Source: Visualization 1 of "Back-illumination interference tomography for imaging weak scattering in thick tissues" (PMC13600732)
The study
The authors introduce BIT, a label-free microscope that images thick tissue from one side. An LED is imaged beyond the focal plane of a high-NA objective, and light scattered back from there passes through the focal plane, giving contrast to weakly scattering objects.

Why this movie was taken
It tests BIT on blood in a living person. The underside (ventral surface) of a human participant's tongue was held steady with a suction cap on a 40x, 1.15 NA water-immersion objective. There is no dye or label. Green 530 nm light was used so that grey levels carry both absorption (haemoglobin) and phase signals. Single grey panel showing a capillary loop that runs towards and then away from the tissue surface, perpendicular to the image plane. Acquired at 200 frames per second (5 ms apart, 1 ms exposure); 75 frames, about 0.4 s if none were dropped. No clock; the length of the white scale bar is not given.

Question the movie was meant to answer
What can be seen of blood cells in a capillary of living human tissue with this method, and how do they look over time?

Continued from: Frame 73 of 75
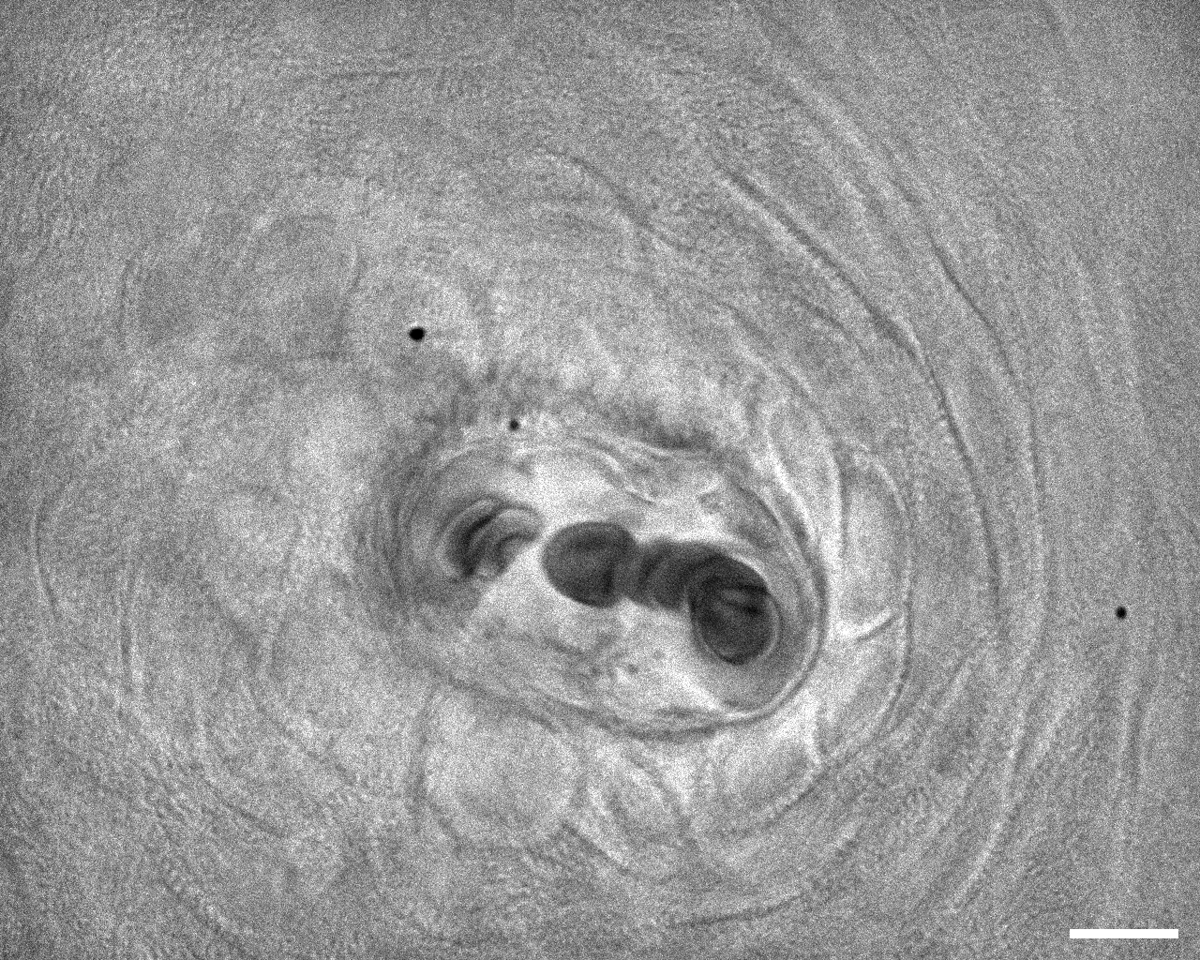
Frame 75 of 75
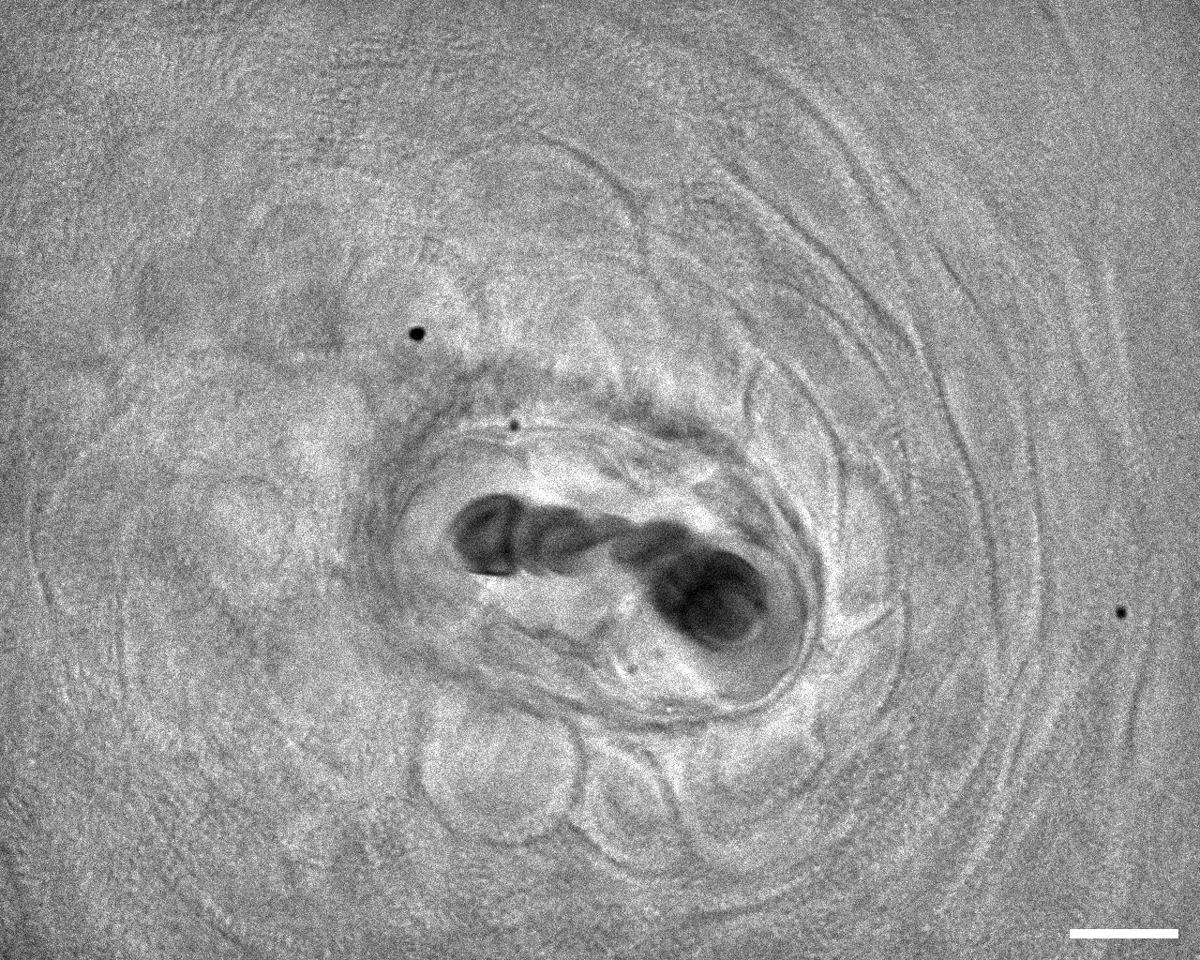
The loop ends the recording back at its fastest pace. The lead cells cover almost half a cell length in one step and slightly more in the next, while the epithelium shares only a small part of that motion. The earlier slowing was therefore reversible within the recording, as a pressure pulse or a passing crowd of cells could produce, though one cycle cannot separate them.

The curved plates at the outflow bend shrink to a faint crescent, then disappear within 10 ms. The oval behind them arrives with its inner fold now a clear seam, favouring two overlapping cells. Farther back, the train stretches to a thin, twisted-looking waist, probably an edge-on or bent cell, while the inflow column darkens and staggers into overlapping discs.

Across the movie, single red cells can be seen bending, tilting and stacking without dye, as supply varies within tens of milliseconds. I saw no convincing white cell.

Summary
The capillary loop lifts blood towards the tongue epithelium and returns it, so oxygen need diffuse only a short way. Haemoglobin makes its red cells dark, and soft, nucleus-free bodies let them bend through the turn. Blood rises in the round, dark limb, crosses the crest and descends at the other end. At first cells cover roughly half a cell length per frame, about 0.75 mm/s if a cell is 8 µm across. Flow then declines gradually: about two-fifths of a cell length by frames 15–30, a third by frames 30–45, and a quarter by frames 56–67. It recovers quickly, reaching half a cell length or more by frame 75. Six isolated steps are about twice as long as their neighbours, and the epithelium tends to jump with the blood, so single frames are probably missing there; the movie then spans about 0.4 s. Trains of cells alternate with plasma gaps. Throughout, columns stacked along the viewing axis fan out on the crest, then often narrow into plates or fade as they turn down. A slow fall and quick rise would suit a pressure pulse. Speed does not follow how many cells fill the crest, so crowding there is an unlikely cause, but crowding elsewhere remains possible; the recording is too short to choose.

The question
The movie answers clearly for red cells, partly for blood cells generally. Individual red cells show edges, folds, hooks and inner rings without dye, and can be followed for several frames across the crest. They bend, rotate and stack, and stay in order within trains. Frame 15 shows a notched cell behind bunched plates and a plasma gap; frame 36, an overlapping two-file train; frame 58, a small pale bent cell; frame 75, a seam between two probable cells. Single views often cannot separate folding from tilt, or one cell from two. Cells are lost when they descend, and overlapping cells merge in the inflow limb. I saw no convincing white cell or platelet, so their visibility remains untested here; a related green-light method does show white cells as paler bodies in human oral mucosa (PMC10587353).

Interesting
1. Flow slows and recovers while the loop and epithelium shift by somewhat more than a cell width and partly return (frames 1, 36, 75). Both could follow the heartbeat: in fingernail capillaries, red cell speed follows arterial pressure (PMC5643323). Tremor or suction could move the tissue independently. The movements are clear; the link is a guess. Record several seconds with a pulse trace, varying suction.

2. Some cells are much paler than neighbours, as in frames 58 and 71. They may be thinner along the light path, defocused or, less likely, poorer in haemoglobin. The difference is clear, its cause uncertain. Image at strongly and weakly absorbed wavelengths with depth steps, and compare with the participant's blood count.

3. Some cells leave the inflow limb as parallel plates, as in frames 39–41. This could be crowding or weak plasma-protein adhesion (rouleaux). Stacking is likely, adhesion speculative. Test whether stacks persist in straighter, less crowded segments, and compare participants with different fibrinogen and haematocrit.

